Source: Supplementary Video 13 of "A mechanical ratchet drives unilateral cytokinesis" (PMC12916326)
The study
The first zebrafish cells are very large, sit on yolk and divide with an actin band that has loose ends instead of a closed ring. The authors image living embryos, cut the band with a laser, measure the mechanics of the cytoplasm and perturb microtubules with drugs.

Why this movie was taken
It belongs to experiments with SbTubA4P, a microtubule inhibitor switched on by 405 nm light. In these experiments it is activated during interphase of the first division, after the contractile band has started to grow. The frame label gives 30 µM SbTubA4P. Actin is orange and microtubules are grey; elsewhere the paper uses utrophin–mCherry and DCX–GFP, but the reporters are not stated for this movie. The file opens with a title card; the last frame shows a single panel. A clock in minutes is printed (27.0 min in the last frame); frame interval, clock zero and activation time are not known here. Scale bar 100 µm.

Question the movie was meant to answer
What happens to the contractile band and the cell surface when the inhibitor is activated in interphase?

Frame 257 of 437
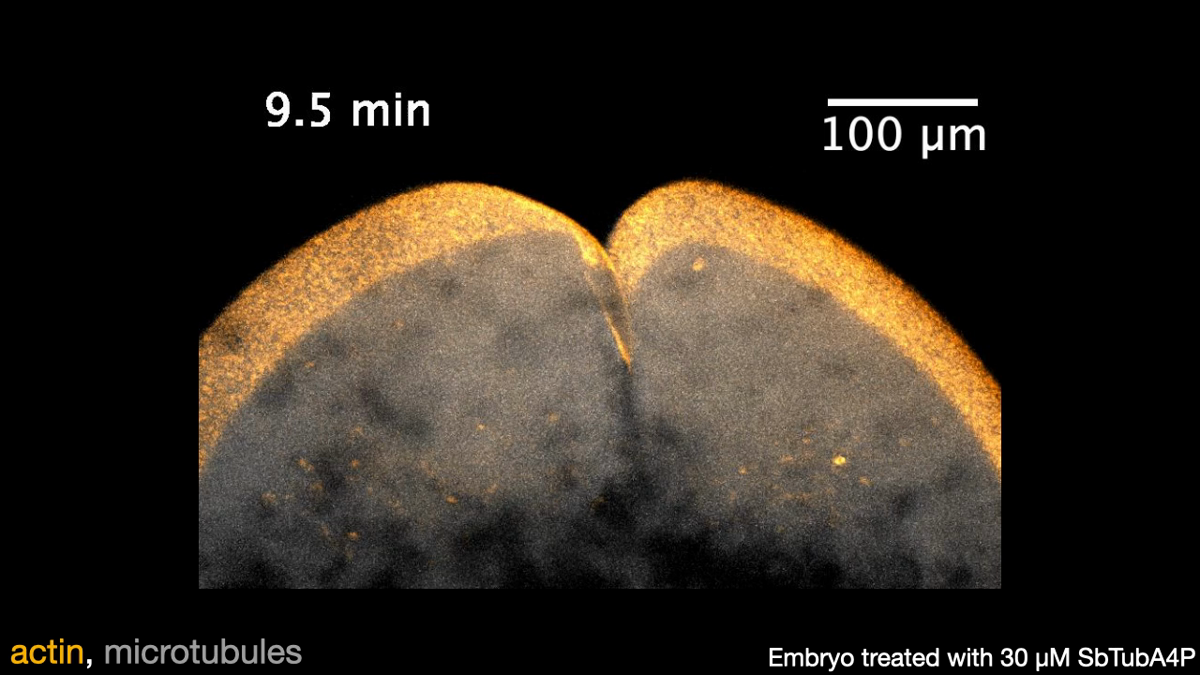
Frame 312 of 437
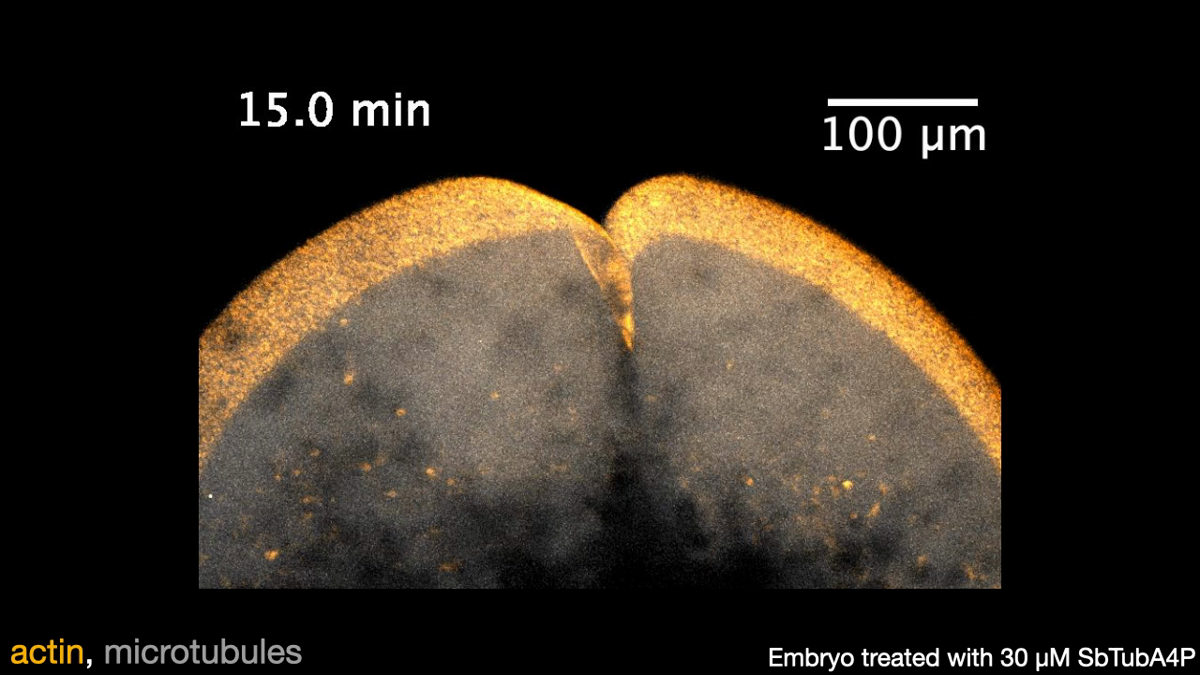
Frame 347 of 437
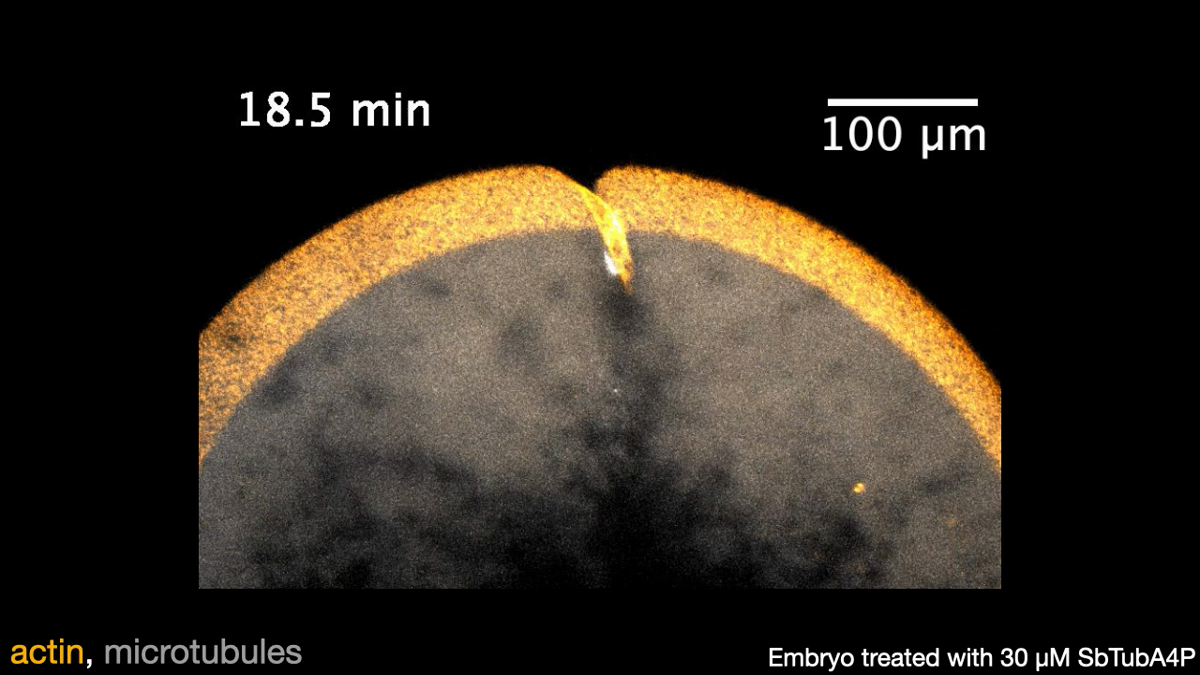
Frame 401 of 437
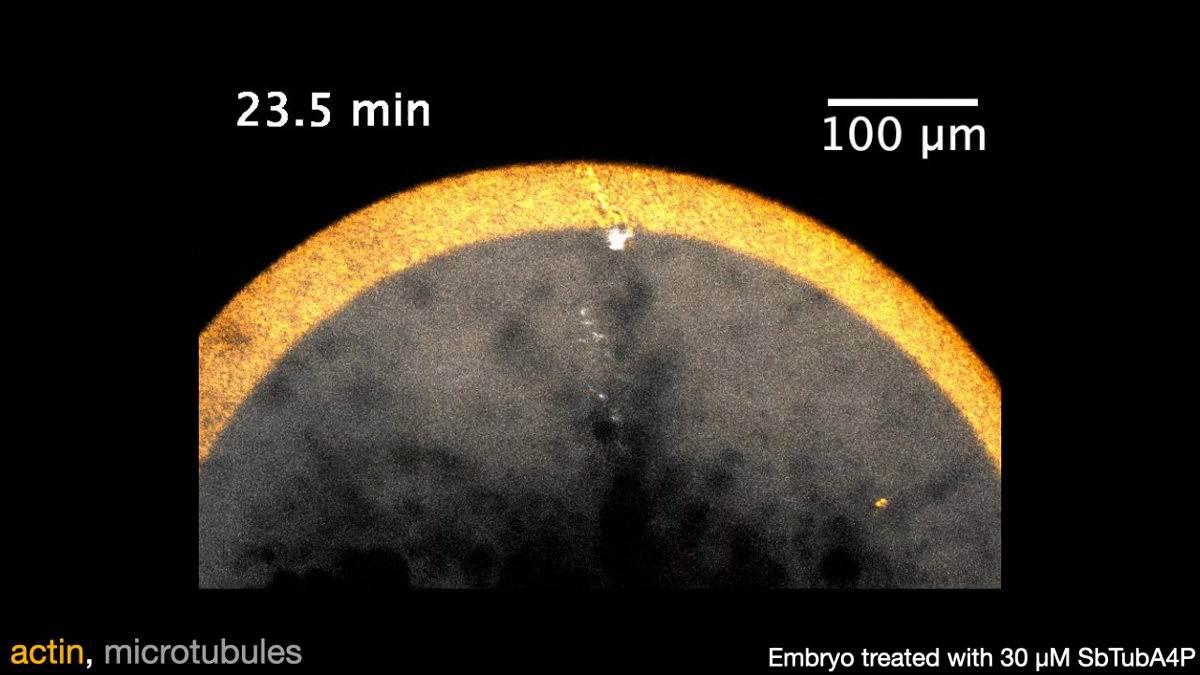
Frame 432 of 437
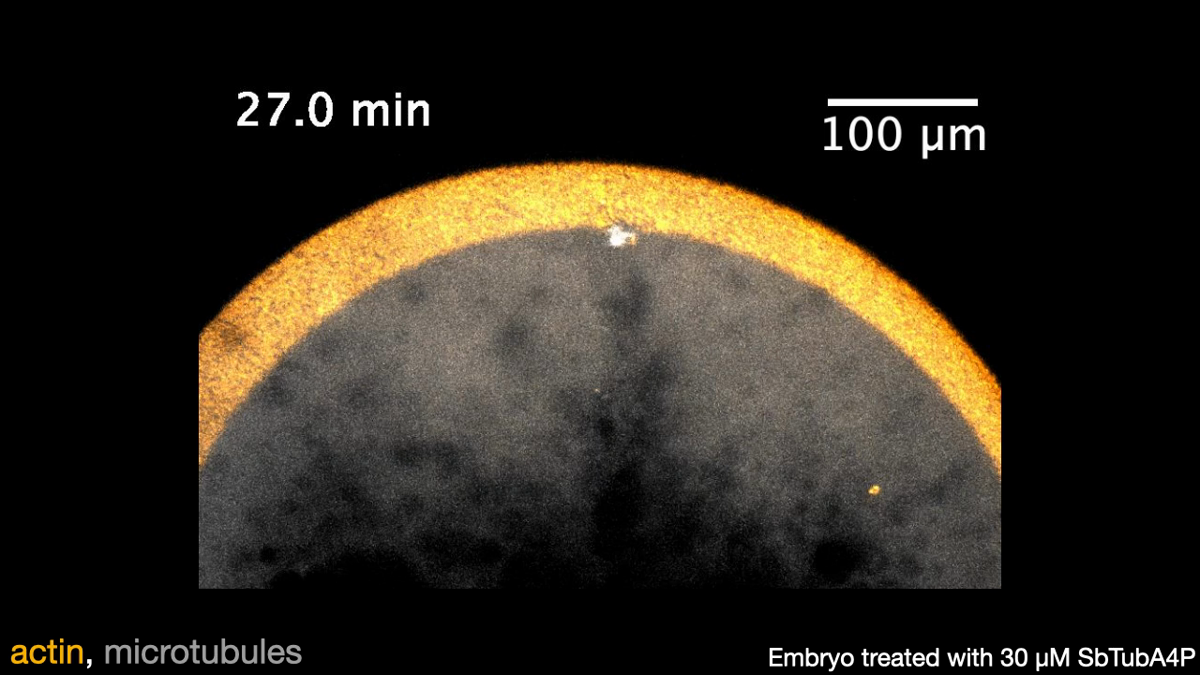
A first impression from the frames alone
Microtubule-reporter specks reappear where the bundles had been, without any regrowth of centrosomal asters. Seen: after about 9 min without visible arrays, small specks emerge from about 18.5-20 min along the former bundle zone, hold nearly the same pattern for several minutes, then fade by 27 min. No aster forms in either half. Established: microtubules normally regrow strongly from centrosomes when inhibition ends. Inference: if the specks are microtubules, assembly is favoured at old overlap sites and not at centrosomes, a kind of local memory of the midzone, gated by mitotic exit. If they are aggregates, the bundles left insoluble remnants that became visible only later.

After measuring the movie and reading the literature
Microtubule specks return at old division plane
In one fish embryo whose microtubules were broken down by a light-activated drug and whose first division failed, small specks of a microtubule marker appeared in the old division plane about ten minutes after the signal there had vanished, while the usual star-shaped arrays did not return; one untreated embryo shows a much stronger signal there after each mitosis.

Limits first: the clear case is one drugged embryo, the one comparable drugged repeat (S4) is weak, and no file contains tubulin, EB3 or midzone labels. What the specks are made of is untested.

After a light-activated inhibitor removes microtubules from a first-cleavage zebrafish embryo, the furrow flattens and the cell stays undivided. Late specks in the microtubule channel at the old plane are real. Wavy bundles there peak at 5-6.5 min; nothing passes threshold from 9.5 to 13.5 min and 0-1 objects until 18; then 2 at 18.5, 10-11 at 20.5-22.5, and 3 at 27 min. Side boxes hold 0-2 throughout. Seven of eight specks in the wider cytoplasm lie on one thin line at the old plane, without actin. They drift upward with the flattening furrow. Their pattern does not match the bundles pixel by pixel: the zone is the same, the sites are not shown to be.

A larger event was missed: from 17.5 min the tip of the collapsing furrow becomes intensely bright in the same channel. Cytoplasmic actin puncta fall just before. In untreated S14, such puncta coincide with spindles, and midplane microtubule signal is high after both mitoses, 727 px at 23.6 min and 682 px at 39.3, with 11 px between. Signal at the first division plane after the next mitosis is therefore ordinary, and stronger without drug. The parallel is imperfect: S14 signal starts rising while puncta are high, its box includes the furrow, S13 bundles precede the puncta rather than follow them, and puncta falls in S13 are about 25 min apart against about 17 in S14.

Two accounts cannot be separated: re-assembly of short microtubules on a lasting mark, or stubs and aggregates that DCX-GFP labels again after mitosis. S8, held in interphase, keeps drug-resistant foci visible for 25 min without a gap, favouring residues; spindles in S14 show that mitosis does not abolish labelling. Refocusing during regression is less likely but open. S4 shows only a small late rise, partly along the actin line.

The paper calls depolymerization complete and uses S13 for ingression speed; Fig. 3b shows foci without comment. Supplementary figures were read as legends, not viewed. The nearest work opened is Xenopus extract with nocodazole-resistant, Aurora B- and MKLP2-dependent foci; what is left is their vanishing and return at a failed division plane, in one embryo. Verdict: observation confirmed; preferential assembly and memory cannot be told; new case of a known kind. Deciding test: tubulin or EB3 with Aurora B, imaged in depth through 9-25 min.

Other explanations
1. Stubs or aggregates persist and DCX-GFP labels them again after mitosis: 35%. For: in S8 (1 embryo, held in interphase) foci stay visible without a gap, 13-25 objects from about 6 to 25 min; sudden onset in S13; no asters. Against: mitosis does not abolish labelling generally, spindles are bright in S14; specks fade by 27 min; S8 foci surround a collapsed band and may be a different structure. The search for mitotic DCX phosphorylation found nothing useful.
2. Specks move into focus as the furrow regresses: 13%. For: regression in the same minutes, specks drift upward; S13 optical depth not established. Against: they fade when motion has almost stopped; several depths brighten together.
3. Drug recovery with general regrowth: 5%. Against: no asters, signal fades again.
4. Noise, bleed-through, compression or display artefact: 2%. Against: z up to 22, 0-2 objects in side boxes, no actin counterpart, continuity over many images.

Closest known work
Nearest: PMC12516129 (opened, passages): in Xenopus egg extract, centrosome-independent asters needing MKLP2 and Aurora kinase B have nocodazole-resistant centres that coalesce into foci. Same: drug-resistant, division-machinery-linked foci without centrosomes. Left as new here: foci in a living embryo, confined to the plane of a failed division, that vanish from view for about 9 min and return; seen in one embryo.
PMC3630083 (opened, passages): zebrafish Birc5b on astral tips and bundled furrow microtubules; no late return in the passages read.
PMC13640693 (opened, passages, preprint): passenger complex at the midplane after anaphase, imaged to the next mitosis; no plane-memory test in the passages read.
PMC2686166 (not opened, search result): Aurora B needed for distal furrow structures in zebrafish.
PMC12916326 (source, opened). A search for reassembly at an old plane in the next cycle found no match.

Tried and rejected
Pixel match of specks to bundles with shifts: failed. Actin bleed-through: none at the specks. Repeated or spliced images: none but the title fade and the saturated image. Actin kurtosis as an M-phase clock in S4: too flat to use. The S13 puncta count is erratic on the left after 21 min (7-51 between images), so only its earlier changes are used. Matching the bundle-to-speck interval (about 15.5 min) to S14's interval: dropped, because the first peaks are at different phases. S6 as negative control: viewed, not measured.

